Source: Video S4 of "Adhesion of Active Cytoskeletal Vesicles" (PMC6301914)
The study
The authors build cell-free giant lipid vesicles containing an actin cortex (rabbit muscle actin, cross-linked and anchored to the inner membrane leaflet by a His-tagged Xenopus anillin fragment). "Active" vesicles also contain 0.1 µM muscle myosin II; "passive" ones have none. They test how the cortex and its motor activity affect vesicle shape and adhesion to glass.

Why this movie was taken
To compare passive and active vesicles, not adhered to a surface, while the osmotic pressure outside is raised. The vesicles sit in the lower compartment of a two-level chamber; concentrated glucose added above diffuses down through a porous membrane. Transmitted-light imaging (the related figure says phase contrast), greyscale, with no fluorescent marker shown. Two panels, one vesicle in each; presumably one passive and one active, but the panels are unlabelled and which is which is unsure. No clock is printed and the frame interval is not given. The white bar has no printed length (20 µm in the related figure).

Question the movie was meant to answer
How does the shape of a vesicle with an actin cortex respond to rising external osmotic pressure, and does myosin make a difference?

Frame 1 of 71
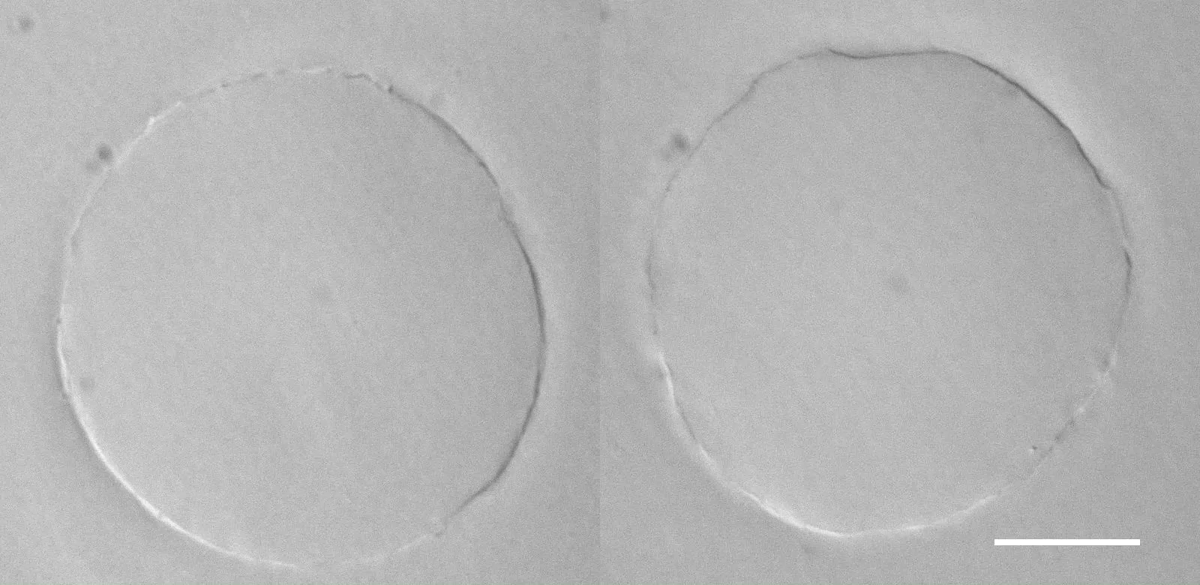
Each panel holds one giant vesicle, a cell-free imitation of a cell surface: a lipid bilayer lined on its inner side by an actin network, which the anillin fragment both cross-links and anchors to the membrane. The bilayer passes water readily but holds back sugar, so as glucose diffuses down from the upper compartment, water should leave and the enclosed volume should fall. Membrane area can barely change, so the surplus must go into undulations, folds or a new overall shape. A bare fluid bilayer can flow into smooth shapes, whereas an attached cortex resists shear and bending and may buckle. In the active vesicle, myosin II could add contractile stress or rearrange the network; the comparison tests whether that changes how the shell deforms.

Both vesicles have nearly circular outlines of similar size, about 67 µm across if the bar is 20 µm, so neither is strongly deflated in any way this view can show. Neither is perfectly taut. The left outline is mostly smooth, but at its lower right a nearly straight stretch ends in a faint, bead-like spot. The right has a flattened, slightly dented stretch at its top, with blunt corners, shallow waves along its sides and small beads on its lower right edge. These probably reflect slight excess area held by an uneven cortex. Such roughness could come from myosin stress, early deflation or assembly, so it does not identify the active vesicle.

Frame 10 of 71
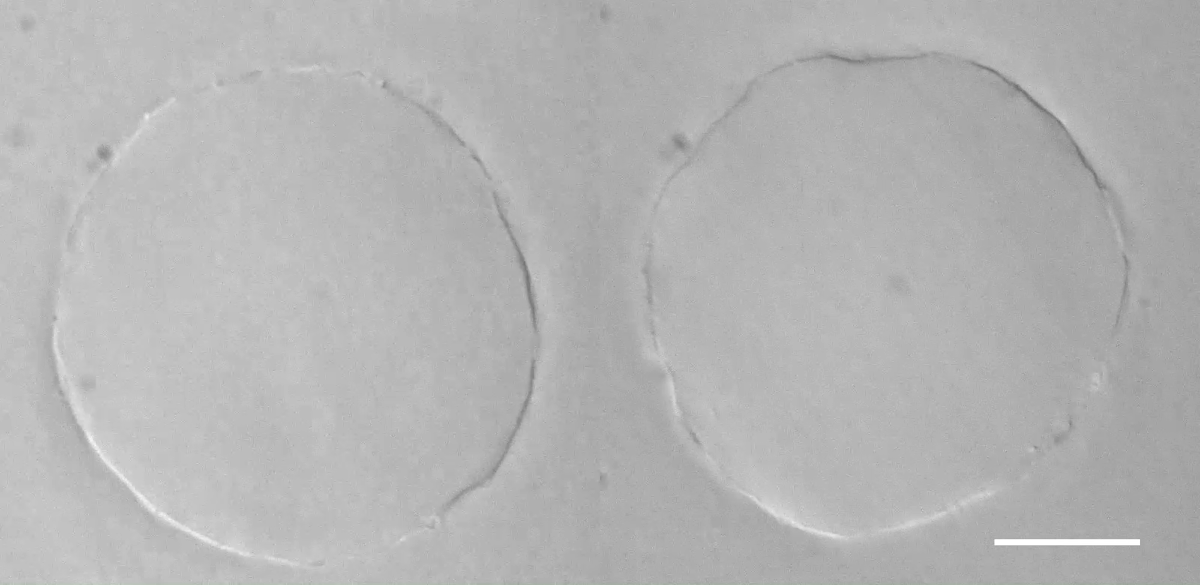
Both shells are beginning to buckle locally rather than shrink evenly, as expected if water is leaving and the attached cortex keeps the surplus membrane from spreading into a smooth new shape. In the left vesicle, the nearly straight stretch at the lower right gradually turns inward, leaving a blunt shoulder beside a shallow concavity that ends at the bead, now a clearer small ring; its upper right flank also flattens. The right vesicle keeps its dent at the top, while its lower flanks straighten, its bottom draws into a blunter-sided point and its lower right edge becomes more broken and folded.

The widths of both barely change and the outlines lose only about 1% of their enclosed area. That does not fix the volume lost, because at constant membrane area a vesicle can empty by flattening or denting from above or below without narrowing. The deformations grow mostly where the outlines were already irregular, suggesting that thinner, softer or pre-bent patches of cortex yield first; shells in general buckle very sensitively to such imperfections [PMC8121925], though cortex thickness is not visible here. Because both vesicles respond this way, deflation alone could explain it, and myosin's contribution cannot yet be separated out.

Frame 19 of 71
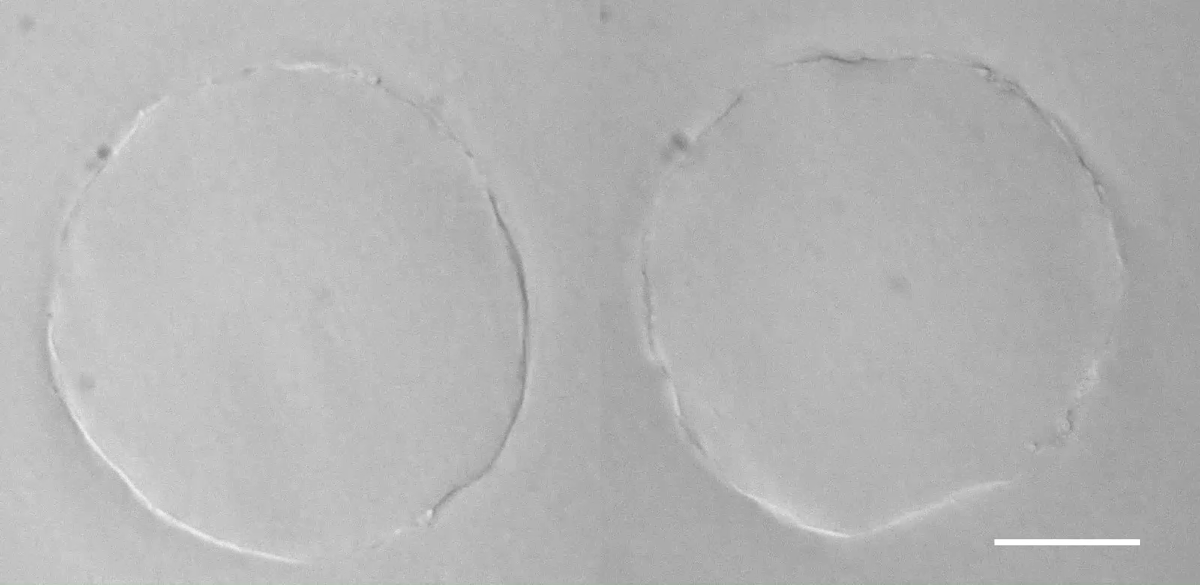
The right vesicle's shell is now wrinkling finely as well as bending broadly, as expected if continued water loss leaves surplus membrane that the anchored cortex gathers into short folds. Its upper right flank, a nearly continuous edge before, first forms a small bump at the shoulder; roughness then spreads down the flank, which ends as a broken, partly doubled line. This was one of the smoother stretches, so buckling is not confined to patches that were already irregular, as I had suggested. Lower down, the wall beside the bottom point goes from slightly bowed outward to straight or slightly inward, sharpening that corner.

The left vesicle changes less: its lower right concavity and bead persist, with slight deepening at most, and the rest stays smoothly rounded. Yet both outlines have lost about the same share of their enclosed area since the start, under 3%, so the difference lies in how the surplus is folded rather than in overall shrinkage; one optical plane cannot say how much volume has gone. Finer wrinkling on the right could reflect a thinner or more uneven cortex, myosin stress, or faster water loss; the shapes alone do not decide. Gaps in the outlines probably mark membrane tilting out of focus, not rupture.

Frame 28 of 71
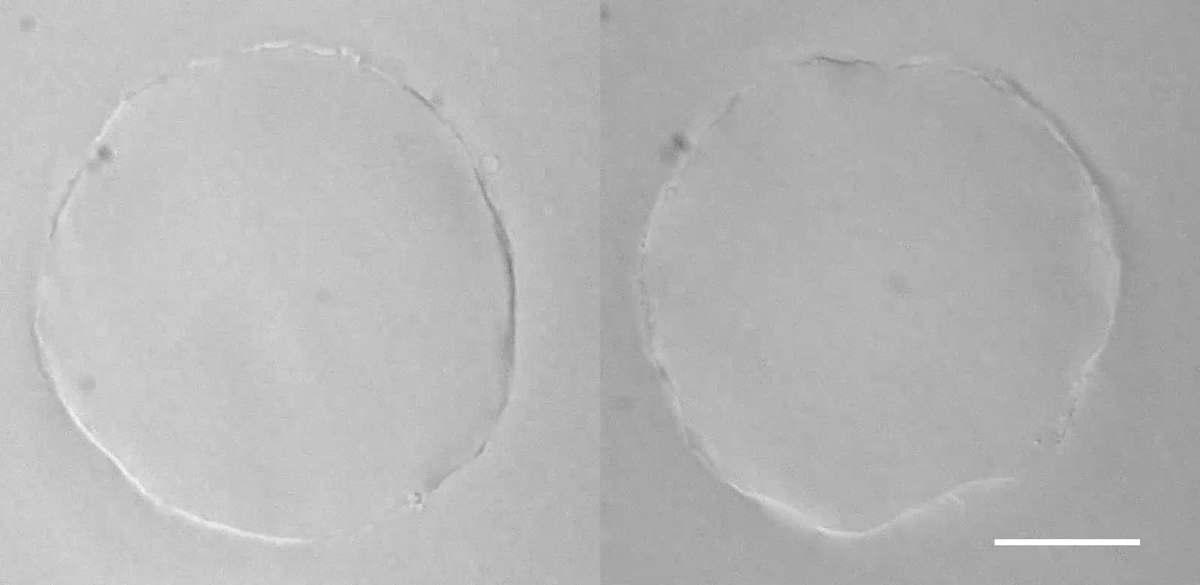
Both shells keep buckling while staying nearly the same width, so the membrane freed by water loss is still being absorbed by bends rather than by overall shrinkage. In the left vesicle the rounded shoulder above the lower right concavity tightens into a distinct corner, and the wall between corner and bead persists as a short facet. Bending concentrated at such corners is what a stiff, attached cortex would probably produce. The bead at its lower end, present since the start, now looks like a small knot, perhaps tightly folded membrane or a tiny bud. This vesicle also shifts bodily early in the interval, as a non-adhered one can, without changing size.

In the right vesicle, the wall beside the bottom point stays bent slightly inward and shows a small crease, while a blunt corner sharpens on its right side. Its left flank turns from a continuous line into a row of small rough beads. Its upper right flank, by contrast, looks smoother than before, so the fine wrinkling I described there has not simply built up: folds may have merged, or moved out of focus. Wrinkling has therefore appeared at one site while fading at another. Myosin's role remains unresolved.

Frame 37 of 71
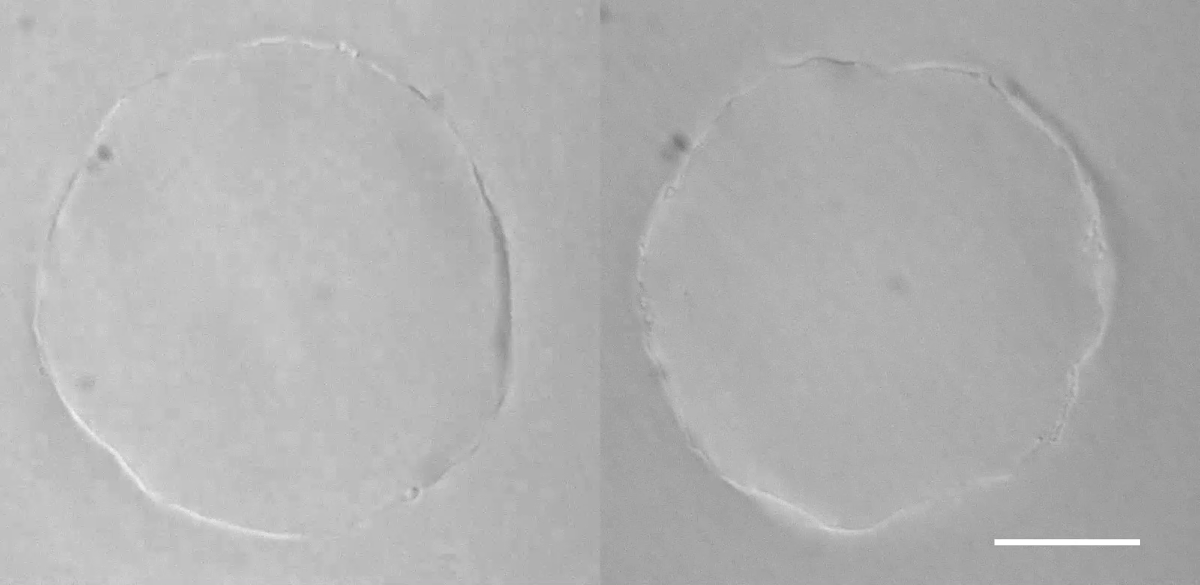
The right vesicle's shell is folding into facets, as expected if water keeps leaving and the anchored cortex resists smooth bending. Its upper right flank straightens from an arc into a flat stretch below a sharper shoulder, and stays smooth, so the earlier fine wrinkles there have given way to a broad facet. The notch at the top becomes more distinct, settling beside a small hump a few micrometres along from the original shallow dent. Further down the right side the wall edges slightly inward, and a cluster of small round beads emerges just inside the outline, gradually, over the middle and later part of the interval. They may be membrane gathered into tight folds or small buds; in other vesicles, osmotic deflation often causes budding or tubulation when the bilayer has a spontaneous curvature [PMC12550850]. So fine structures and broad facets form side by side, at different places.

The left vesicle changes more gently: its right wall flattens slightly, and a shallow bend becomes clearer on its lower left, a previously smooth region, while the bead at the lower right keeps its place. Both outlines remain close to their earlier width. The right is more crumpled, but that alone does not identify myosin.

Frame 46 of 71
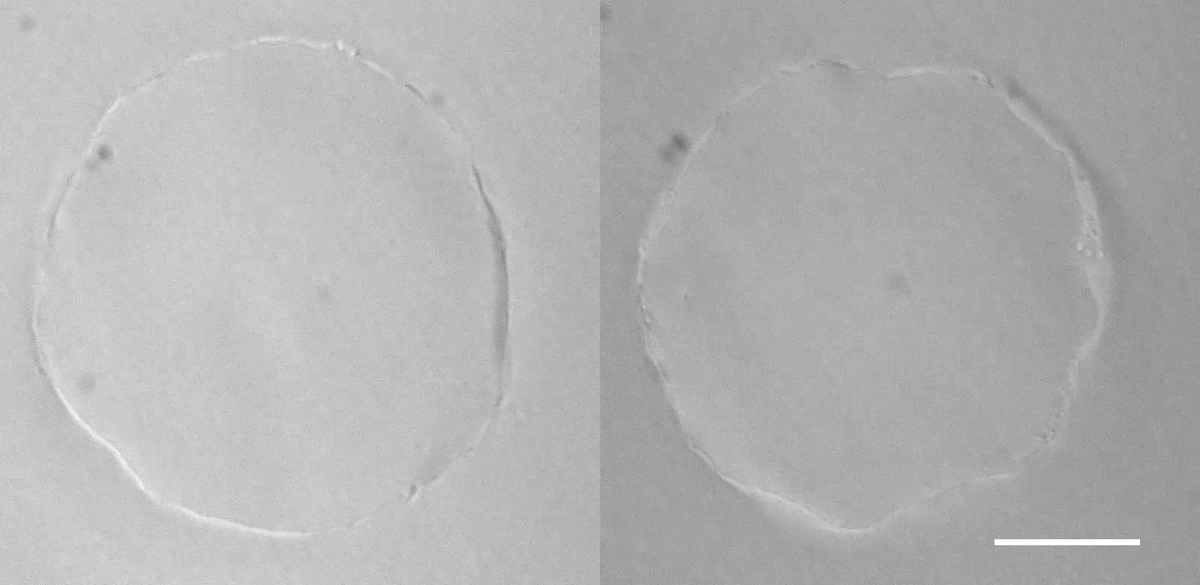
Water loss is probably continuing, and the right vesicle's shell answers by sharpening and deepening bends it already had rather than by starting a new mode of collapse. Its upper right flank breaks at a clearer corner between two flatter facets, and the wall below edges slightly inward. The top notch deepens, and the wall beside the bottom point bends a little further inward, leaving more marked corners at both ends. On the right flank, the cluster of small round beads that emerged earlier persists and becomes more distinct, its members shifting slightly against one another but staying at the same patch of wall. Beads that neither wander off nor disappear are probably still joined to the shell, whether they are tight folds or small buds.

The left vesicle's changes remain gentle: its lower left bend deepens slightly, its upper left flank becomes a little wavier, and the bead at the lower right stays put. Its width hardly changes, while the right vesicle's outline narrows slightly. The right one remains more faceted, which could reflect myosin stress, a weaker cortex or faster deflation.

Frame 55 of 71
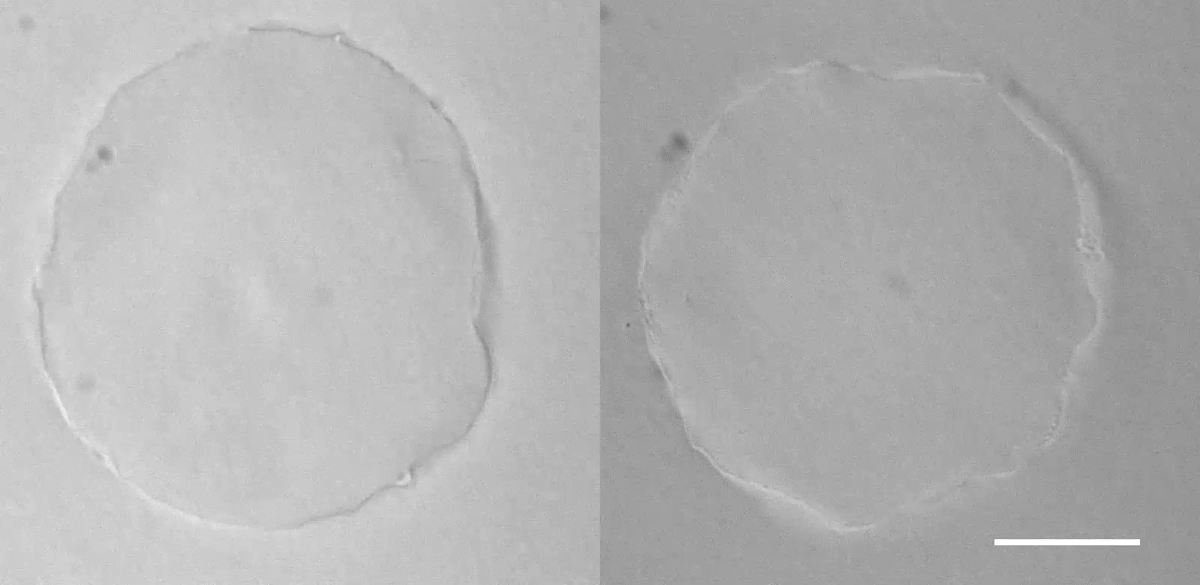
The left vesicle, until now the gentler of the two, is folding its shell more strongly. Its right wall is pushed inward at one point, making a notch above a rounded bulge, and this deepens gradually over the later part of the interval, by about a micrometre. That progression suggests the cortex is buckling under continuing water loss, with bending focused at a weak spot. A thin crease also lies inside the upper right outline, probably a fold in the shell seen face-on. The left side gains a small corner, while the lower left bend becomes shallower and partly doubled.

The crease, corner and lower left change appear abruptly midway, together with a shift in position and outline contrast. A refocus or time gap probably exposed a different level, so their sudden onset, and most of the vesicle's narrowing, may not be real. The crease does lie in a faintly shaded area that was already visible before the jump, so the face of the shell was probably tilting there beforehand.

The right vesicle changes slowly: its facets and bead cluster persist, and its lower right corner sharpens into a small step, as if the wall above it were tucking in. Both shells now clearly buckle, so visible folding alone does not indicate myosin.

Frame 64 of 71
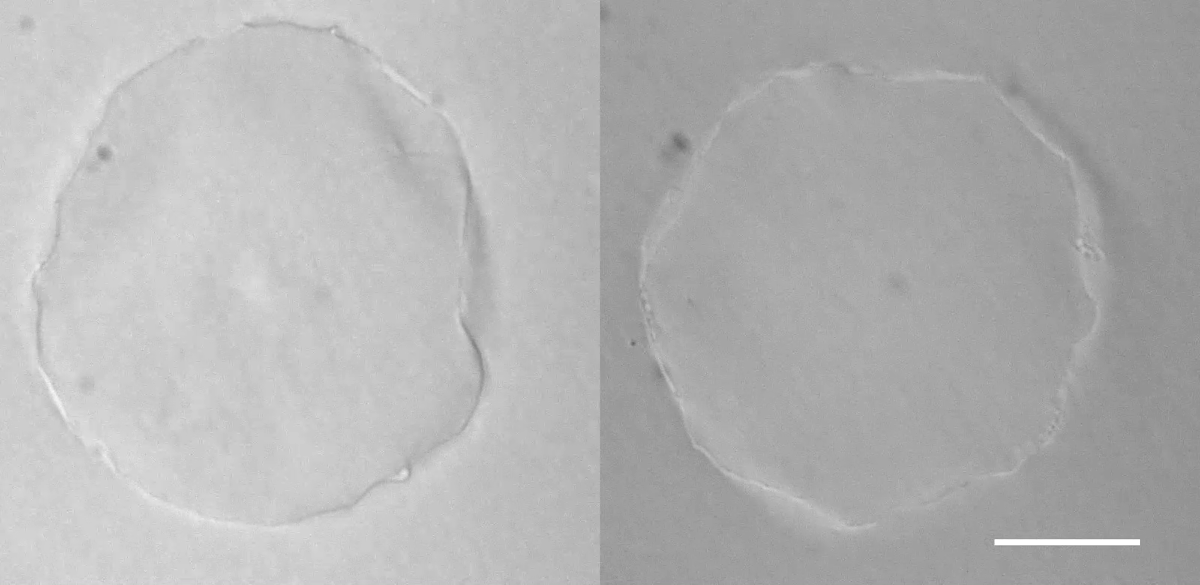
The left vesicle's shell is yielding along one whole side, with neighbouring buckles on its right probably joining into a larger inward fold. The wall above the notch moves steadily inward and the notch deepens, while the left side barely moves. From about the middle of the interval, the upper right flank also flattens from an arc into a straight facet, ending at a blunt corner. The crease inside it persists as a broad shaded band develops alongside, suggesting that the face of the shell is tilting inward there. This growth without another jump strengthens the case for a real fold, though its earlier onset remains uncertain.

Continued water loss probably drives this, with already bent cortex giving way more easily than intact curved wall. The slight narrowing comes from this side, so it reflects local collapse rather than even shrinkage.

The right vesicle largely holds its faceted shape and bead cluster. The left is now changing faster, but local stiffness or deflation rate could explain that as well as myosin.

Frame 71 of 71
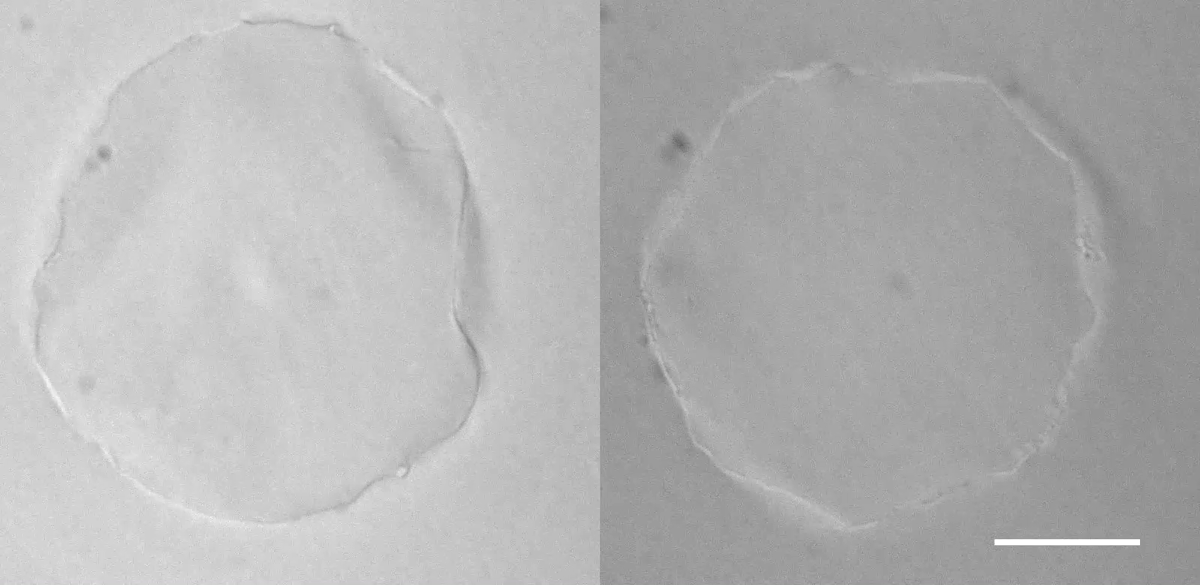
The left vesicle's shell is now buckling on its other side as well, so the collapse is no longer confined to the right wall, where my last note placed it. Its left wall, almost still before, draws inward by about half a micrometre just above the left corner, turning a gentle wave into a shallow bay, while a shaded band gains a sharper edge on the face beside it, probably where the shell tilts inward. The notch on the right and the wall above it also keep moving in, by roughly a micrometre, though more slowly than in the last interval. Continued water loss probably recruits this second site as the first fold stiffens or shares its load.

The right vesicle keeps its facets and bead cluster; a shaded patch growing inside its left wall may be another shallow dent, though the outline there hardly moves.

By the end, both shells have crumpled into facets and folds while their outlines enclose only about a tenth less area than at the start, as expected if an anchored cortex prevents smooth reshaping; folding out of this plane may hide a larger loss of volume. They differ in timing and pattern, but with unlabelled panels and one vesicle each, that difference cannot be assigned to myosin.

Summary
Each giant vesicle is a lipid bilayer lined by an anchored, cross-linked actin cortex. As glucose arrives outside, water should leave through the bilayer; osmotic deflation lowers volume while membrane area stays nearly fixed [PMC12550850], so the surplus must be taken up by shape change. Both vesicles start with nearly circular outlines, about 67 µm wide if the bar is 20 µm, with slight irregularities (frame 1). By frames 10–19 both are buckling locally: the left deepens a concavity at its lower right, and the right wrinkles finely along its upper right flank. From frame 28 to 46 that flank turns into smooth facets with sharp corners, while beads form lower on the same side; the left changes gently. The left then folds strongly, its right wall notching inward (frame 55) and deepening by frame 64, followed by its left wall by frame 71. The right mostly holds its facets. The area inside the outlines falls by roughly a tenth (about 9% left, 10–13% right), partly through local inward folding; part of the left vesicle's narrowing coincides with a focus jump between frames 49 and 50. Volume cannot be read from one plane. The cortex probably behaves as a stiff shell that bends at weak places. Frame intervals are unknown.

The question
The movie answers the question partly. It shows that cortex-lined vesicles crumple as external osmotic pressure rises: instead of becoming smooth, reshaped bodies, both acquire dents, corners and facets, and one also wrinkles finely (compare frames 1, 19, 37 and 71). Osmotic deflation is the likely cause, although glucose and volume are not measured and no cortex-free vesicle is shown here. Another movie of the study (mmc4) shows an elongated vesicle with a smooth, slowly undulating outline, a useful contrast, but I could not establish its composition. Myosin's role is not answered. The right vesicle wrinkles and facets earlier (frames 19–46) and the left folds broadly later (frames 55–71), but the panels are unlabelled, with one vesicle each. Since one is presumably passive, crumpling probably does not require myosin; whether myosin alters its timing or pattern remains open.

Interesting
First, several bends stay in place: the right vesicle's bottom point and the left's lower right kink last from early frames to the end, and the right's top dent persists, though it narrows to a notch a few micrometres along. The cortex may hold its shape like a solid, with built-in weak spots; shell buckling is known to be very sensitive to imperfections [PMC8121925]. I am moderately sure of the persistence, less of the cause. Label actin, map its thickness before deflation, then dilute the outside and deflate again to see whether creases return.

Second, small beads differ in history. The one at the left kink, and some on the right vesicle's lower right edge, are there from the first frame, so they need not be products of this deflation. The cluster on the right flank appears only at about frames 30–37 and then stays put, and a row roughens the left flank of the same vesicle from about frame 22. The later ones could be buds or tight folds storing surplus membrane where it detaches from the cortex. Confidence in their timing is good, in their nature low; two-colour confocal imaging of lipid and actin would tell.

Third, the right vesicle's fine wrinkles give way to a smooth facet at the same site (frames 19–37), whereas the left mainly makes broad folds. Short wrinkles may merge into larger folds as deflation proceeds, or may leave the focal plane. Wrinkle spacing might also report cortex thickness or stiffness, but deflation rate could matter. Confidence is low; vary actin, cross-linker and myosin separately at a controlled osmotic ramp, imaging many vesicles in three dimensions.

